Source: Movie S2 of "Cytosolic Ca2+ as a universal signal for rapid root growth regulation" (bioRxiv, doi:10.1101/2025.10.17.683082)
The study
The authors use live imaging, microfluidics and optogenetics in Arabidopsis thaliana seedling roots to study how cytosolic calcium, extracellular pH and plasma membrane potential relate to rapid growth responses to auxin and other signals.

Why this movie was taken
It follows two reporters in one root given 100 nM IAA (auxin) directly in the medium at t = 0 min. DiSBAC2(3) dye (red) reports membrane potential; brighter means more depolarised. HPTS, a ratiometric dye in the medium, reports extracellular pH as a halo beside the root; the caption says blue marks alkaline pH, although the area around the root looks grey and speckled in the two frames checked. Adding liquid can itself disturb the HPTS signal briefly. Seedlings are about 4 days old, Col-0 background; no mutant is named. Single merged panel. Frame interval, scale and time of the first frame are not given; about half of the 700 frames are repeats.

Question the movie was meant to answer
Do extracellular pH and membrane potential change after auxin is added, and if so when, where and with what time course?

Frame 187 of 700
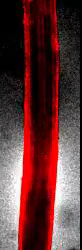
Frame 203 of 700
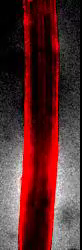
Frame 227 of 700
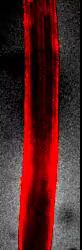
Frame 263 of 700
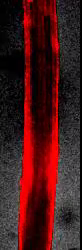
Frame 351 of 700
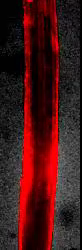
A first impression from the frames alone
The two alkaline phases may have different footprints: the burst lingers tipward, while the second phase is centred further shootward. Seen: during the decay (about 180-203) the halo is lost first from the shootward half, and the last saturated rim lies beside more tipward cells. In the close-up at 187-203 the brightest medium is toward the tipward end. When the halo returns (379-459) the gradient is reversed: the rim is brightest at the shootward end of the same close-up and weakens tipward. The late rim (679-699) is also biased shootward. The notes treat the site as fixed. Established: other work places the resting alkaline domain in the transition and early elongation zone and links it to AUX1, AFB1 and CNGC14. Inference: the burst and the sustained phase may come from partly different cells or transport mechanisms, or the cells that re-acidify first may also be those that re-alkalinise first. Saturation during the burst hides its true maximum, so the shift is clearest between the decay and the second phase.

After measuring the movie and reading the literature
Root alkaline halo fades tipward, returns further shootward
In one root given auxin, the alkaline halo fades last on the tip side and returns further toward the shoot, but the flare and the return begin beside the same stretch of root, and whether different cells cause them is untested.

Two limits come first. No mock or mutant movie exists and the movie cannot be converted to a normalised ratio, so no cause can be tested here. And my own first explanation, that the fading halo looks tipward only because the resting alkaline domain shows through, failed: after subtracting the resting signal, the fading excess still peaks tipward on both flanks, at rows 201-208 left and 196-197 right. In Movie S1 the same subtraction shows no tipward lingering, on 0 of 2 flanks.

What is seen, in one root, is a reversal. Near-root brightness is greatest at rows 186 and 194 while the burst fades and at rows 162-170 when the halo returns, on 2 of 2 flanks. Shootward rows reach half-fall about 24 frames before tipward rows, and half-return about 20 frames before them. Drift is at most 0.2 pixel.

What is not seen is a different centre for the two alkaline phases. The burst maximum is clipped, but its unsaturated rising edge peaks at rows 161 and 156, and the second-phase increment at rows 163 and 160. Their extents do differ: the burst reaches further tipward than the early second phase on both flanks, a difference that shrinks by frames 460-480. Liquid mixing may add to this wing; the authors call the initial HPTS jump an artefact.

The reading I keep, at about even odds, is one responsive stretch that recovers and returns from its shootward side, beside a zone that becomes alkaline slowly and stays so. This fits the first reader's second alternative better than separate cells. Which cells or transporters act is untested. Movie S1 agrees on lasting shootward alkalinisation, while its raw maximum follows the tipward-then-shootward sequence on only 1 of 2 flanks, and local decay rate shows a trend on only one flank of this root.

The paper already contains the main zonal difference. Its text places the burst in the transition zone and a slower persistent build-up in the elongation zone; Fig. S1B plots the dip and second rise by zone; Fig. S7A gives the elongation-zone course and its loss in afb1 and cngc14. Serre et al. describe the resting domain and its amplification by auxin. What remains as new is small: shared increment centres and a shootward-first order in one root. Distal-normalised, unsaturated ratios from several roots with mock addition would decide whether either is general.

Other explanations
1. Different cell populations or transporters for the two phases. For: tipward rows join the burst more than the early second phase (2 of 2 flanks). Against: increment centres coincide (2 of 2). Untested; about 0.15.
2. Resting halo showing through the decay. For: raw decay profile correlates with baseline at 0.96-0.98; scaled baseline plus constant fits it with R2 0.93-0.95 at 187-203, better than scaled onset (0.75 left, 0.31-0.36 right). Against: the excess over baseline is itself tipward (2 of 2 flanks), so simple addition fails and the resting shape would have to be rescaled. About 0.2 as the main cause.
3. Liquid addition and mixing produce the tipward wing. For: left signal peaks near rows 198-220 at 109-113 before the local burst; the Fig. S4A legend calls the initial jump an artefact. Against: the wing lasts to about frame 200. About 0.15 as the main cause; the right rising-edge window (111-119) also overlaps addition.
4. Display clipping. Exaggerates the saturated rim, but strip means are almost never at or above 245 at 187-203, so it cannot make the reversal.
5. Drift: excluded, at most 0.2 px.
6. Diffusion and a rising background: blur extents and flatten the late profile; not separable here.

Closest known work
Nearest: the source preprint, Fig. S1A,B and text (opened). Same: treatment, dye, transition-zone burst, dip and second rise, persistent more shootward alkalinisation. Left as new: only the coinciding increment centres and the shootward-first order, in one root.
Nearest other paper: PMC10414970 (Serre 2023, passages read). Same: resting alkaline domain in the transition/early elongation zone, raised by auxin and controlled by AUX1-AFB1-CNGC14. Differs: profiles after 20 min of IAA; the passages read do not compare two phases.
PMC13384898 (Nat Plants 2026, passages read): strong surface but mild cell-wall alkalinisation with 100 nM IAA; no two-phase footprint in the passages read.
PMC10264606, PMC5862985, PMC10468202: search entries only.

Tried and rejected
Resting-halo explanation as the main cause: rejected after the baseline-subtracted test. 'Faster local decay shootward' as a rate: left 0.0195 to 0.0131 per frame, right no trend (0.011-0.014), not claimed. Near-minus-far subtraction: unstable because the halo fills the narrow field. Locating the burst maximum directly: saturated. Centroids: disagree between flanks (left onset 179 against 162; right 162 against 162), so reported but not relied on. Excess peaks after about frame 205 run to the image or window edge and were not used. Objects at rows 228-242 left and 200-232 right masked. Two searches for older surface-pH work found nothing closer. Absolute time: not given, not used.

